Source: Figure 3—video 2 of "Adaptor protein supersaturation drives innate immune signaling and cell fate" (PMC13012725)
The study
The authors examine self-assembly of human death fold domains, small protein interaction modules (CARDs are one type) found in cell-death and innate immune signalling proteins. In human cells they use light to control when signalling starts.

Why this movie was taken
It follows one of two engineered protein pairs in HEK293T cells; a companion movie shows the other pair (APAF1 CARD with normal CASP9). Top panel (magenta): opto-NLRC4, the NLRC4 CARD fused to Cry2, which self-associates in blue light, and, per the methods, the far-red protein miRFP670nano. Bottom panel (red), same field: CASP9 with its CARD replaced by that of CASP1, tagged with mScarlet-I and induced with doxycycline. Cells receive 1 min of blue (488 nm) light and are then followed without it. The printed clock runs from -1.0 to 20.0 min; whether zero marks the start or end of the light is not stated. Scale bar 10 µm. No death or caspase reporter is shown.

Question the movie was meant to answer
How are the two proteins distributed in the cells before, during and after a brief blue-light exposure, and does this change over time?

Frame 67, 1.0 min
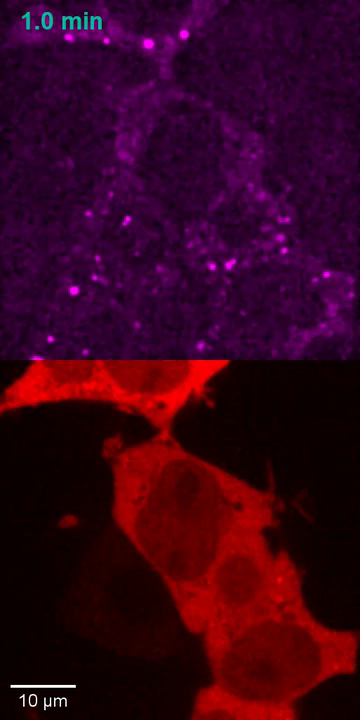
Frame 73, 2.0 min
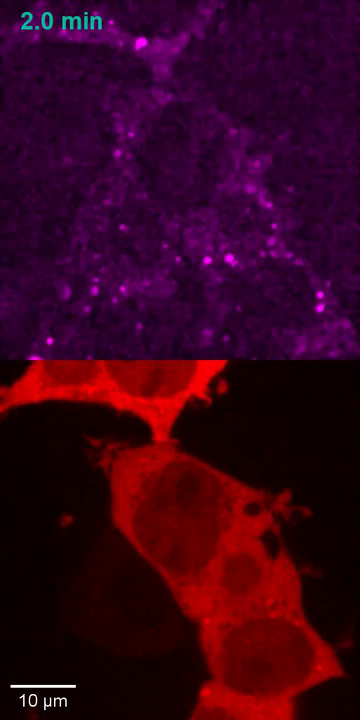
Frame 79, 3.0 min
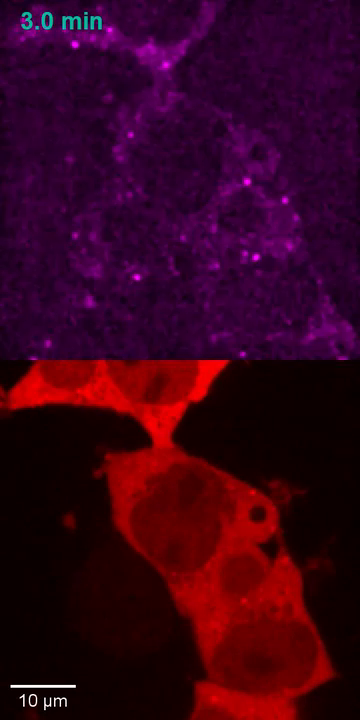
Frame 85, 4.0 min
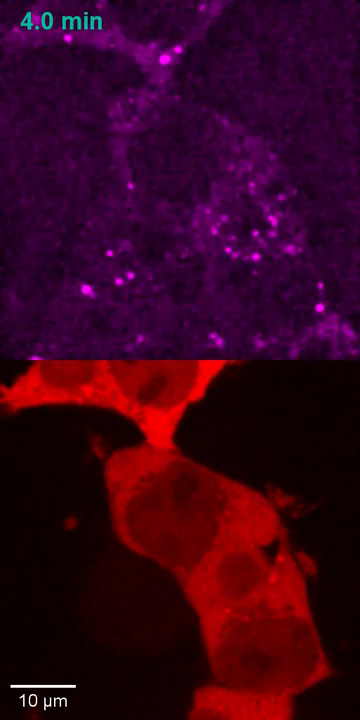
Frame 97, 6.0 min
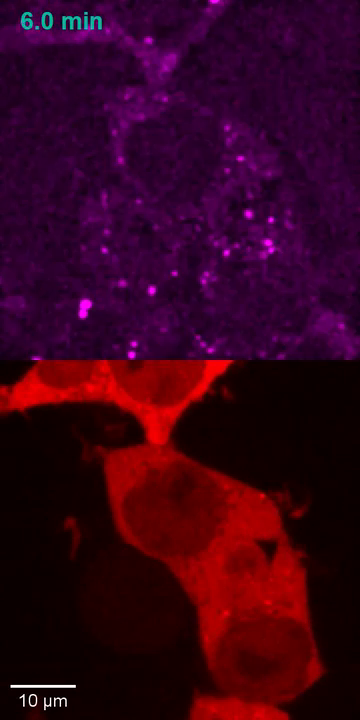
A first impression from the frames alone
A one-minute light pulse leaves opto-NLRC4 assemblies that last at least 19 minutes in the dark. Seen: opto-NLRC4 puncta multiply during the light and remain bright at 20.0 min, with the largest bodies late. My earlier notes put the signal in puncta at 20.0 min at about three quarters of its 1.0 min value, while opto-APAF1 clusters in the companion were at background. Established: Cry2 relaxes in the dark over minutes. Inference: light acts as a trigger and NLRC4 CARD contacts then hold the assembly, a form of molecular memory. The two movies also differ in partner and expression, so the comparison is not clean.

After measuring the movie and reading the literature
Protein clusters outlast the light that started them
In one movie, clusters of the engineered inflammasome protein opto-NLRC4 are still present 19 minutes after a one-minute blue-light pulse, in most but not all parts of the field, while those of the comparison protein dissolve; the paper itself reports and plots this.

CARDs are small modules by which cell-death proteins pack into polymers. Here a light-clustering tag, Cry2clust, is fused to the CARD of NLRC4, in cells that also carry CASP9 with the CARD of CASP1. Do clusters made in one minute of light survive in the dark? The controls that would say why (Cry2 alone, interface mutants, no partner, no light) are not among these files, so the cause is untested.

The clusters do survive, in one field of one movie. It holds 31 distinct images. Integrated spot signal was 30.9k before light, 103k at 1.0 min, 65k at 3 min and 112k at 20.0 min. Bodies fell from 88 to 47 while the largest roughly doubled in area. Background and noise were flat. The reader's three quarters is too low. The same measurement on opto-APAF1 fell from 531k to 17.9k, 3.4%, so it sees dissolution when it happens. Both baits share one Cry2clust cassette, and CRY2clust clustering is known to reverse.

Persistence is not uniform. Late signal exceeds the early level in 5 of 6 regions but grows significantly in only 3 of 6. A CASP9-bright cell at the top edge nearly returned to its early level at 11-15 min and recovered; another, lower in the field, fell below its early level and partly recovered. Focus or movement could cause such swings. The low-CASP9 neighbour and its surroundings returned to their early level (rho -0.40, p=0.08). An earlier looser mask exaggerated this, and the cell alone shows no trend. It is one cell, and the bright cells that do not grow speak against a simple rule by partner level.

CARD contacts are still the best explanation, because the same tag without them to help does not explain lasting bodies; but whether NLRC4's contacts suffice, or CASP1's do the work, is open. Red signal at magenta bodies exceeds random points throughout, yet it was already high at three pre-light spots and fluctuates. The reader's inference is therefore only partly supported.

The source paper states and plots the finding: supersaturable puncta continue to grow for at least 20 min, Fig 3C shows NLRC4-Cry2 rising while APAF1-Cry2 returns to baseline, and Fig 3D shows this field. It also warns that slower dissolution may contribute. The nearest other opened paper is the group's BCL10 study, in which the bait dissolved and only the adaptor polymer lasted.

Verdict: real, already reported, nothing left as new in the persistence itself.

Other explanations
1. Retention mainly by the CASP1-CARD partner (a version of the best explanation). For: the one low-CASP9 region returns to its early level. Against: CASP9-bright cells also fail to keep signal steadily (lower cell drops below its early level at 5-9 min, top-edge cell nearly returns to its early level at 11-15 min); the low cell alone shows no trend (rho -0.29, p=0.22); it rounds up. About 30%.
2. Growth of pre-existing assemblies, independent of light. For: 36 spots at -1.0 min and no unlit time course here. Against: signal is level for 0-0.2 min, then rises 2.5-fold to 1.0 min. The paper's unlit cells hardly die (Fig 3E), but puncta were not counted there. About 10%.
3. Coalescence or movement into the plane. For: counts fall while bodies enlarge; the dips and recoveries in the top-edge and lower cells look like focus or movement. Against: whole-field signal is not lost. About 35% as a contributor, under 10% as the whole.
4. Imaging lasers keep Cry2 active. Methods use 561 and 633 nm, and opto-APAF1 dissolves. About 3%.
5. Display scaling artefact. Flat background and noise. About 3%.

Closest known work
PMC13012725 (source, opened): same movie, same observation, same conclusion with the stability caveat. Nothing about persistence is left as new.
PMC9342958 (opened, passages): nearest other paper. CARD9 CARD-miRFP670nano-Cry2clust and BCL10-mScarlet in HEK293T after a 1 s pulse; BCL10 polymers keep elongating after CARD9 clusters dissolve. Same light-trigger/lasting-polymer logic; there the bait dissolves, here the bait remains, which the source paper already plots.
PMC5482817 (opened, passages): CRY2clust clustering reverses after light ends.
PMC10366993 (opened, passages): Cry2olig replaces the CARD in opto-caspases; light-induced death, not CARD assembly persistence.
PMC10754905 (search only): opto-caspase-8 apoptosis.
Searches found no other opto-NLRC4 persistence paper.

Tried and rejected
- Reader's three-quarters retention: got 1.09.
- Dissolution in the low-CASP9 cell: a loose mask exaggerated it because its box cut bodies off at y=320; tighter mask rho -0.29, p=0.22.
- 'CASP9-bright cells grow': pooled rho 0.89 was carried by the middle group; the pool excluded the top-edge cell. Split by region, growth is in 3 of 6.
- Steady rise of red recruitment: noisy, and 28 before light.
- Rescaling and bleaching: background and noise flat.
- AIM2 wild type as a clean positive: cells lyse and signal falls.
- By eye, Fig 3D 'Before' is not this movie's -1.0 frame and its '1 min' panel resembles clock 0.5; not measured, not pursued.

